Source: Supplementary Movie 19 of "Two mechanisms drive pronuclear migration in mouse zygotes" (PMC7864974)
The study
The authors film live mouse zygotes after in vitro fertilisation and disturb parts of the cytoskeleton, to learn how the male and female pronuclei, which enclose the paternal and maternal chromosomes, are positioned before the first division.

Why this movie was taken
It compares microtubules in zygotes with and without a drug that depolymerises actin. Eggs were injected before fertilisation with mRNAs for EMTB-mClover (white, microtubules) and H2B-mCherry (magenta, DNA). Three zygotes are stacked vertically: top, DMSO (solvent control); middle and bottom, 5 µg/ml cytochalasin D. Airyscan confocal images, shown as projections of a subvolume around the middle of the cell (per the matching figure, 5 sections for EMTB and 11 for H2B, 4 µm apart). The printed clock runs from 0.00 to 2.00 h, with 0 h being pronuclear formation; 9 frames, about 15 min apart. Scale bar 10 µm. Male and female pronuclei are not labelled in the frames.

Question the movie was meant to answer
How do the microtubules and the DNA look and behave over time in control zygotes and in zygotes treated with cytochalasin D?

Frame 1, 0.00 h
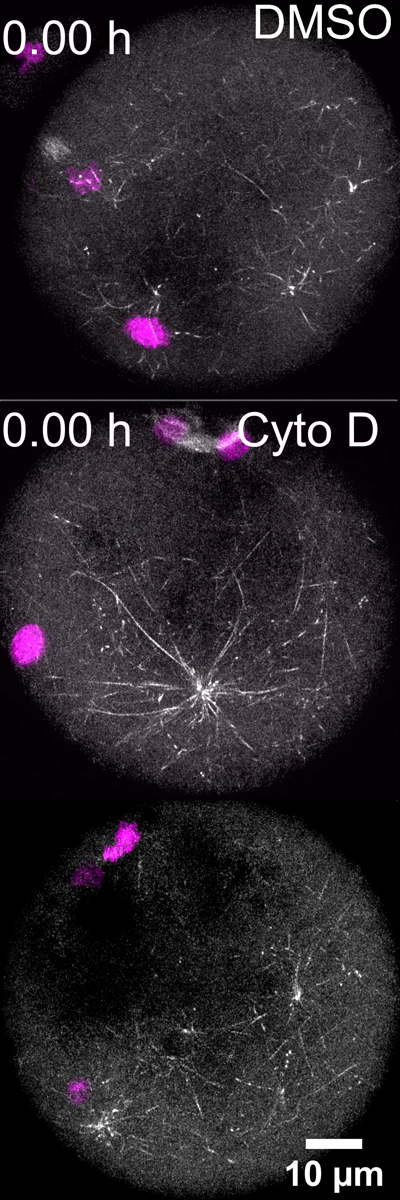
A newly fertilised mouse egg must bring two pronuclei, one around the sperm's chromosomes and one around the egg's, from the cell edge towards its middle before the first division. From other work, the sperm's centrioles are quickly degraded in mouse (PMC4725770), so microtubules grow from many acentriolar organising centres. Dynein can carry pronuclei along them, while actin drives cortical and cytoplasmic forces. Cytochalasin D removes actin, testing what microtubules look like and what DNA movement remains without it.

At pronuclear formation the DNA is still peripheral in all three zygotes. In the control, H2B marks a compact mass near the cortex and a looser, lobed one. An EMTB-rich patch, probably the midzone of the meiosis II spindle, lies between the looser mass and a third H2B mass just outside the egg, probably second polar body DNA. The looser mass is therefore probably maternal and the compact one paternal. Control microtubules are short and sparse, spread among several small foci, one of them on the inward side of the compact DNA.

With cytochalasin D, the middle zygote has one dominant aster with long microtubules reaching across the cytoplasm, away from the DNA. Two cortical DNA masses flank an EMTB-rich bridge, suggesting segregated meiotic chromosomes; the bottom zygote also has a cortical pair. The bottom zygote keeps several asters, one near a small solitary DNA mass, so a single large aster is not a uniform drug effect.

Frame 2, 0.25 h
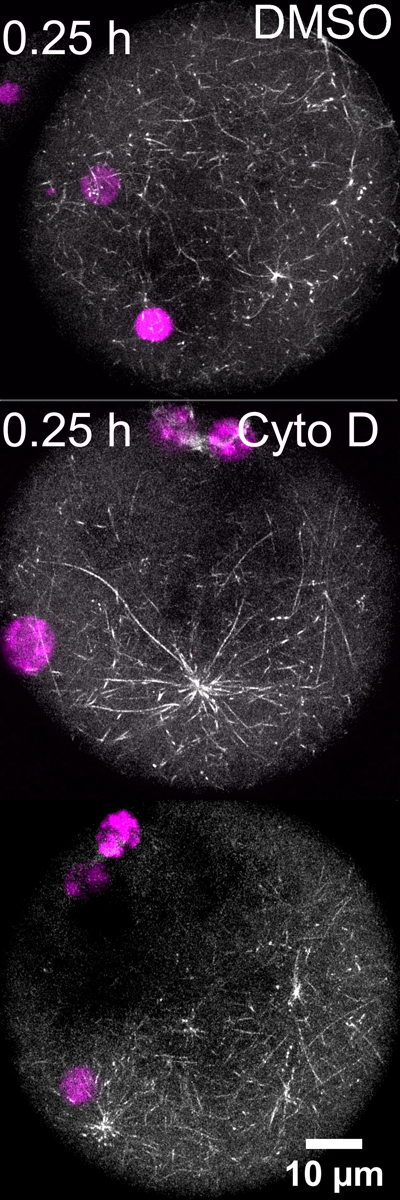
All three zygotes are leaving meiosis and building interphase pronuclei. In the control, both DNA masses have become smooth and round, as expected once an envelope encloses decondensing chromatin, and both have moved 2-3 µm. The H2B outside the egg rounds up too, as a polar body nucleus would. The EMTB-rich patch is not seen; it may be disassembling or may have left the imaged depth. A tiny H2B spot now lies at that cortex beside the presumed maternal mass, perhaps a stray chromosome. Many more short microtubules fill the cytoplasm, probably because nucleation rises as meiotic kinase activity falls.

Cytochalasin D does not block DNA decondensation or microtubule growth. In the middle zygote the solitary mass swells from about 8 to 11 µm but stays at the cortex; the big aster holds its place, with more short microtubules around it. The paired cortical masses also expand around a shrinking EMTB bridge. Both sets probably remain in the egg because polar body extrusion, which needs actin (PMC6101414 blocks it with latrunculin), failed. In the bottom zygote the small mass rounds up and enlarges beside its aster with only about 1 µm of displacement, while the brighter of the paired masses stays lobed at the cortex. Early inward movement thus seems weaker without actin, though one interval is thin evidence.

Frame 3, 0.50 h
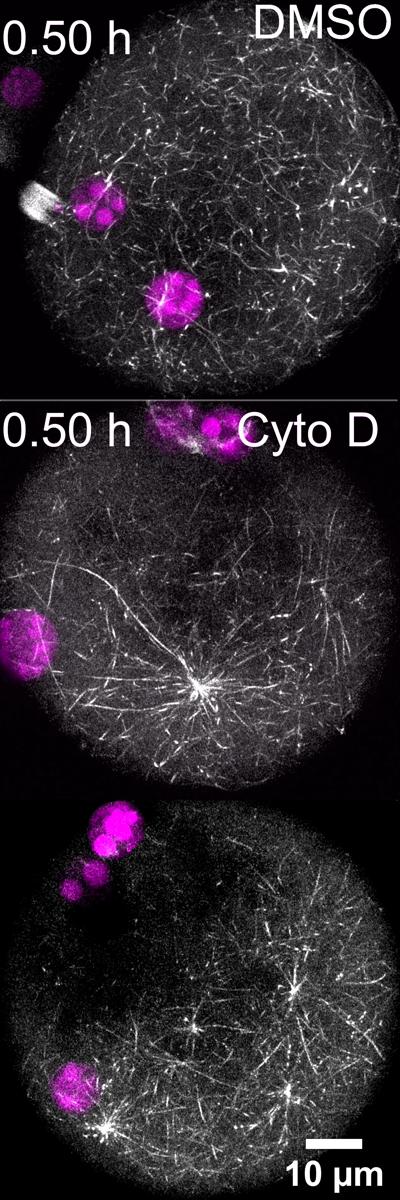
The pronuclei are now swelling as they import protein and their chromatin decondenses. Both control pronuclei widen from about 7.5 to 10-11 µm and gain bright round H2B bodies, probably nucleolus precursor bodies that take up excess H2B-mCherry. The pronucleus farther from the polar body, presumed male, makes its biggest step, about 6 µm inward, and the pronuclear centres close from about 27 to 22 µm. A small microtubule focus lies at or over its surface, where dynein could pull. The other stays near the cortex, beside a barrel of parallel microtubules that is probably the meiotic midzone, supporting its reading as female. The midzone is in view again, about 10 µm along the cortex from its first position. The presumed female pronucleus and a cytoplasmic aster shift the same way round, so the egg has probably turned slightly. The control cytoplasm now holds a denser, scattered microtubule mesh.

With cytochalasin D, nuclei also form and enlarge but remain cortical. In both zygotes each of the paired DNA sets is now a rounded nucleus holding brighter round bodies. In the bottom zygote one set is bright; the other is a faint nucleus containing two bodies, more likely nucleolus precursors than separate small nuclei. That zygote's asters become fuller, yet the solitary pronucleus barely shifts beside one; the middle zygote's large aster also stays put.

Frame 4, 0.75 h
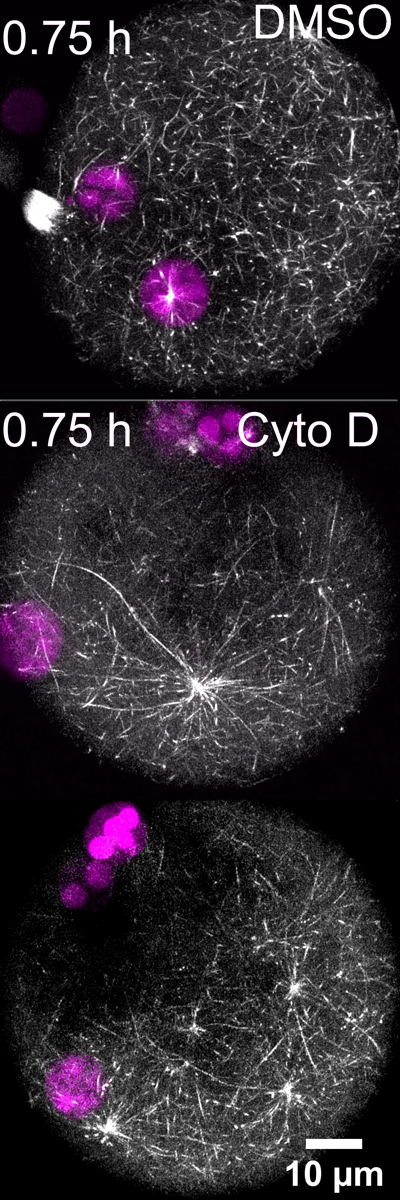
The control pronuclei keep growing, to about 11.5-13 µm, and one is probably gathering its own microtubule array. On the presumed male pronucleus, the small focus has become a bright aster whose short microtubules spread over the nuclear surface. Dynein on the envelope could gather microtubule minus ends there, although local nucleation would look similar. This pronucleus moves only about 1 µm, so a stronger aster does not yet bring faster transport. Its H2B-rich bodies become fewer and larger, as fusing nucleolus precursors would. The presumed female pronucleus shifts about 2.5 µm, mostly along the cortex past the midzone, which is now brighter. The tiny H2B body persists between them, possibly a stray chromosome in its own envelope.

With cytochalasin D, the solitary pronuclei also enlarge but stay peripheral, so growth is separable from inward movement. Asters hold their positions, and even the middle zygote's long curved microtubule bundle keeps its shape, while the control mesh is almost wholly rearranged within 15 min. Actin may normally stir the cytoplasm and disperse such arrays; cytoplasmic flows driven by actin and myosin Vb are known in mouse zygotes (PMC4725770).

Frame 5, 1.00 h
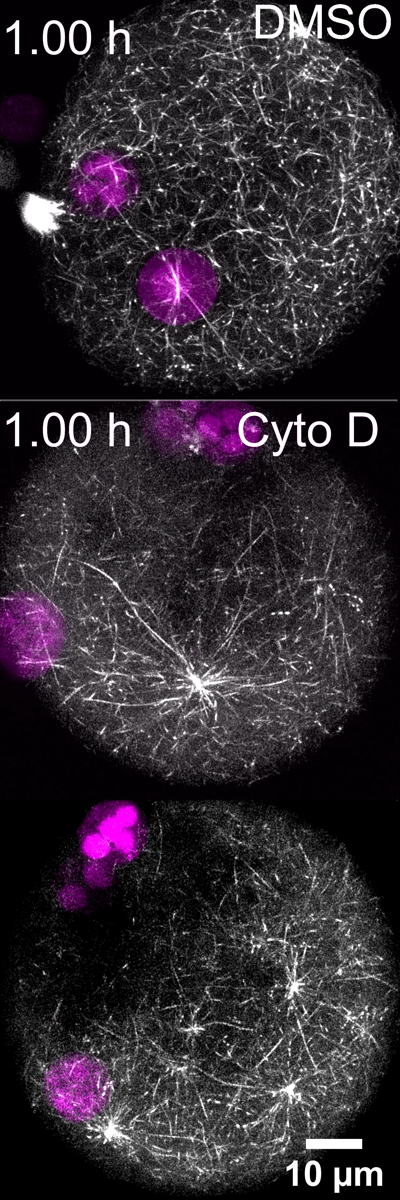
The control zygote now grows its pronuclei faster than it moves them. The presumed male pronucleus swells from about 13 to 14.5 µm but shifts only about 1 µm, and its several H2B-rich bodies have become one large round body, probably by fusion of nucleolus precursors. Multiple small precursors normally fuse into one in mouse pronuclei (PMC6101414). Its compact aster becomes an elongated focus, with one straight microtubule or thin bundle running about 10 µm into the cytoplasm. That could give dynein a longer track to pull on, though little transport results so far. The presumed female pronucleus reaches about 12.5 µm, still with several bodies, and slides 1-2 µm, mostly along the cortex. More microtubules cross it, but it has no dominant aster. A thin microtubule strand spans the gap to its partner, yet their centres do not converge. The midzone's inner edge frays, probably as its bundles begin to come apart, and the stray H2B body is barely detectable.

With cytochalasin D, the solitary pronuclei stay peripheral with several H2B-rich bodies each, and every major aster keeps its place, even though individual microtubules around them change. Microtubule turnover therefore continues without actin, while aster repositioning does not, consistent with lost cytoplasmic stirring.

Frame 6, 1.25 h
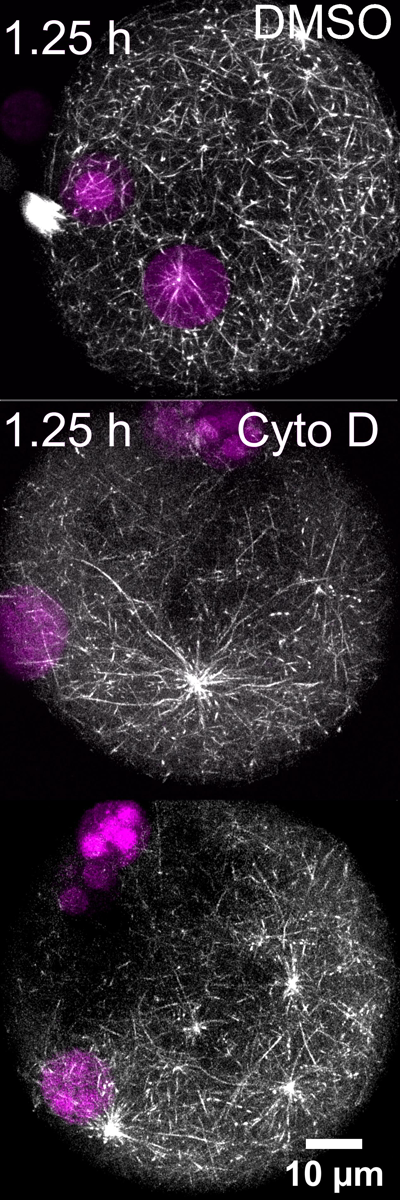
The control pronuclei are still mostly growing, and their small movements do not yet bring them together. The presumed male pronucleus swells from about 14.5 to 15.5 µm and shifts roughly 1.5 µm inward. The presumed female reaches about 13 µm but slides back 1-2 µm toward the midzone, so their centres end about 1 µm farther apart. The microtubule strand between them is gone, so it was probably a chance, short-lived contact.

The elongated focus on the inner pronucleus has reopened into a fan of microtubules spreading over the envelope. Its focus lies slightly behind the direction of movement, so if dynein pulls, it more likely acts along the microtubules reaching inward. In the presumed female, several H2B-rich bodies give way to one about 7 µm wide, as they did in its partner one interval earlier. Nucleolus precursor fusion explains this better than chance overlap in the projection.

With cytochalasin D, both solitary pronuclei still hold several separate H2B-rich bodies although they are of similar size, so precursor fusion may be slowed without actin. They remain peripheral and the asters keep their places, again separating microtubule organisation from net transport.

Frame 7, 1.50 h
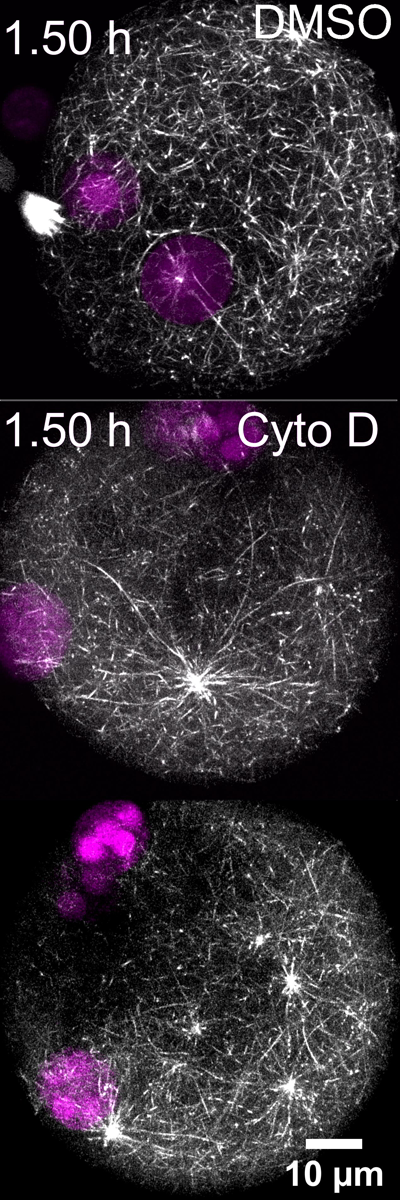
The control pronuclei now draw closer while still growing. Their centres converge by about 1.5 µm, undoing the last interval's separation. Most of this comes from the inner pronucleus, which moves a little over 1 µm inward and swells to about 16.5 µm; the presumed female, near 14 µm, moves less than 1 µm away from the midzone. Swelling also narrows the gap, so the approach is not transport alone.

Curved microtubules now line the inner pronucleus along the side facing its partner. Dynein on the envelope could pull along them, although growth could simply press the envelope against nearby microtubules. The fan shrinks to a compact focus, and its one long microtubule points outward, opposite to the movement, so it is unlikely to be the pulling track. The midzone splays further at its inner end, supporting bundle disassembly.

With cytochalasin D, the solitary pronuclei stay cortical and the established asters stay put. In the bottom zygote a faint extra focus becomes compact and bright, by nucleation, gathering of microtubules or movement into the imaged volume.

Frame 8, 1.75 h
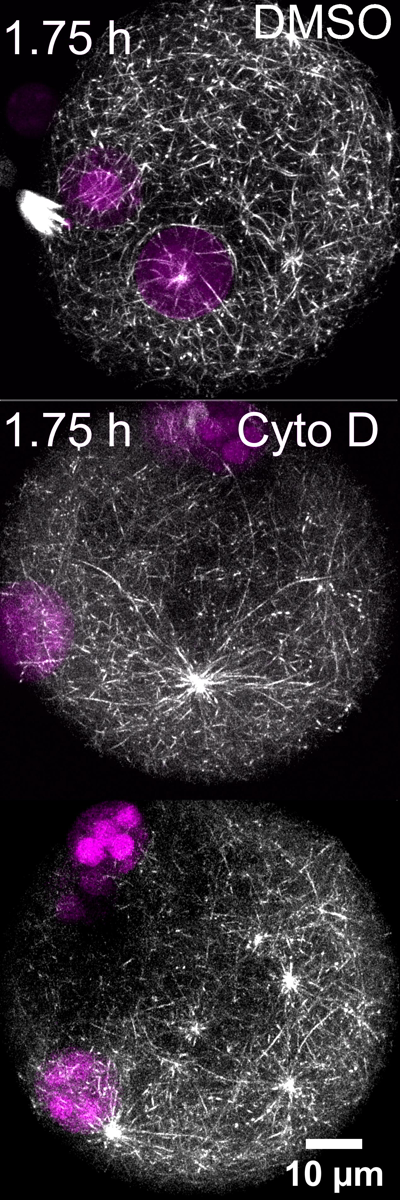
The inner control pronucleus keeps moving toward its partner at a similar slow rate, about 1.3 µm, while swelling from about 16.5 to 17.3 µm. The presumed female grows to nearly 15 µm but scarcely moves, so their centres converge by only about 1 µm.

The inner pronucleus's compact focus opens again into a broad fan, but the focus itself stays almost fixed as the pronucleus moves past it. It is therefore probably not a rigid tow point; dynein spread over the envelope could use other microtubules, including those still curving along the leading side. A tiny H2B spot appears again at the midzone, so the stray body had probably left the imaged volume.

A cytoplasmic aster in the control also nearly holds its place, so a stationary aster alone does not show that actin stirring is lost. The finer arrays are more telling: much less of the control's pattern than of the treated zygotes' carries over from one frame to the next.

With cytochalasin D, solitary pronuclei and major asters remain put. In the bottom zygote the solitary pronucleus now shows about four separate H2B-rich bodies, and its brighter cortical nucleus still holds several. Multiple nucleolus precursors thus persist in nuclei about as large as the control's female pronucleus, which holds one.

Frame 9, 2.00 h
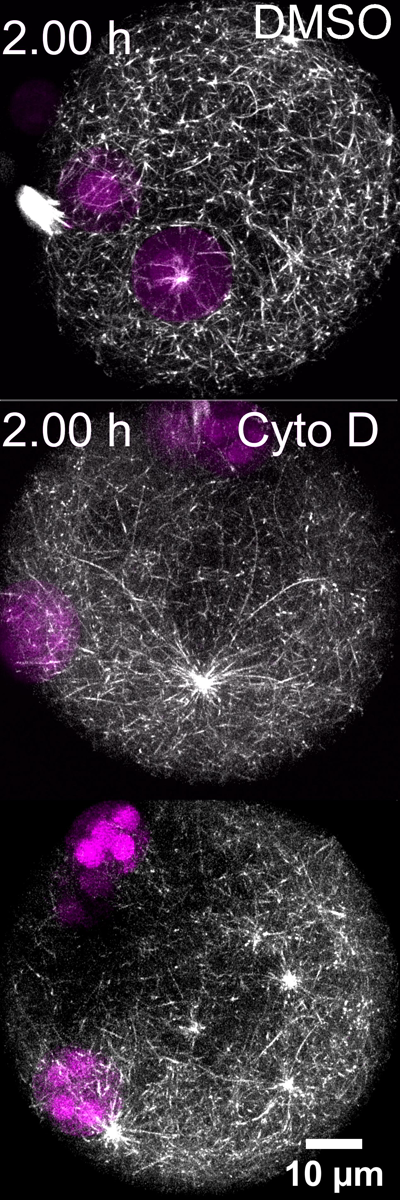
The control pronuclei have paused. The inner one reaches about 18 µm but shifts less than 1 µm, while the presumed female stays near 15 µm, so their centres barely converge further. The microtubule cage still curves along the inner pronucleus's leading side, and its fan stays in place, so having these arrays is not enough to drive steady movement. The long, outward-pointing microtubule has gone. A cytoplasmic aster to the inner side shifts about 1 µm and keeps a thick bundle running toward the pronucleus's leading side, a possible dynein track, though no pull is evident.

With cytochalasin D, the bottom zygote's solitary pronucleus still holds about four H2B-rich bodies and stays beside its aster; the middle zygote's holds several too. Each control pronucleus has one, so nucleolus precursor fusion is probably delayed in the treated zygotes. The middle zygote's solitary pronucleus extends about 1 µm inward, partly by growth, and remains cortical.

Over two hours, microtubules assembled and nuclei matured without actin, but inward movement largely failed. Microtubules stayed more unevenly spread around persistent asters than in the control's mesh, although the middle zygote's became more even as finer microtubules accumulated. This is consistent with actin dispersing them. Three zygotes cannot separate lost stirring from lost cortical pushing.

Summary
A fertilised mouse egg must bring two pronuclei inward without a centrosome from the sperm, using scattered microtubule organisers, probably dynein, and actin. In the control, the DNA starts near the cortex. From 0.00 to 0.50 h the chromatin rounds into pronuclei, sparse microtubules become a mesh, and the inner pronucleus, probably male, travels about 8 of its total 12 µm. This brings the pronuclear centres from about 29 to 22 µm apart; they then hardly converge (21 µm at 2.00 h) and do not meet. The inner pronucleus creeps on, with a bright aster from 0.75 h, and reaches about 18 µm wide. The presumed female, beside the meiotic midzone and the second polar body, reaches about 15 µm and shifts only about 3 µm net. In each control pronucleus several H2B-rich bodies become one, by 1.00 h (inner) and 1.25 h (female).

With cytochalasin D, chromatin decondenses and nuclei grow, but both chromosome sets of meiosis II probably remain in the egg. Solitary pronuclei move 0-3 µm, stay cortical and keep several H2B-rich bodies, and large asters persist while finer microtubules accumulate.

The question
The movie answers this clearly as description, but only partly as mechanism. Control microtubules progress from a few foci (0.00 h) to a fairly even mesh (0.50-2.00 h) with an aster on the inner pronucleus, and most of the pattern changes every 15 min. With the drug, microtubules still assemble but stay more uneven around fixed asters: one dominant in the middle zygote, several in the bottom (compare 0.00, 1.00 and 2.00 h). Their pattern largely carries over between frames (correlation 0.4-0.8 after alignment, against about 0.1-0.3 in the control and 0.15-0.23 in another untreated zygote of this study). DNA forms growing nuclei in both conditions. Only the control shows clear inward movement, mostly by 0.50 h; treated DNA is still cortical at 2.00 h, as reported when a lower dose was added during migration (PMC4725770). One control, two treated zygotes and a limited imaged depth leave the frequency and cause of these differences open.

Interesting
First, the control's fastest movement precedes its bright pronuclear aster (0.75 h). Actin at the cortex may push first and microtubules carry later. In another movie of this study, a zygote without microtubules (nocodazole) still moves its presumed male pronucleus about 11 µm inward in the first 15 min, which supports this; a small focus beside the paternal DNA at 0.00 h keeps a microtubule role possible. I am fairly confident about the timing, moderately about the cause. Adding cytochalasin D or a dynein inhibitor before or after 0.50 h, with 1-min 3D tracking, would test this.

Second, in the bottom treated zygote an aster sits beside the solitary pronucleus throughout, and the cytoplasm near the paired DNA stays microtubule-poor. The aster may lack productive pulling, and the poor zone may reflect lost stirring or packed organelles. Persistence is clear; the explanation is uncertain. Tracking organelles and inhibiting myosin or formins could separate these.

Third, nucleolus precursors probably fuse into one in both control pronuclei by 1.25 h, but several persist in both treated solitary pronuclei at 2.00 h (about four in the bottom one). Actin flows may shake the nucleus and help precursors meet. The amount of precursor material per nucleus also decides whether a single body forms (PMC6101414), and the treated eggs share it among three nuclei rather than two. Fusion also looks slow in female pronuclei of nocodazole-treated zygotes in the study's other movies, so loss of actin need not be the specific cause. I am confident of the difference here, less of its cause. A precursor marker, and cytochalasin D added after polar body extrusion, would separate these.

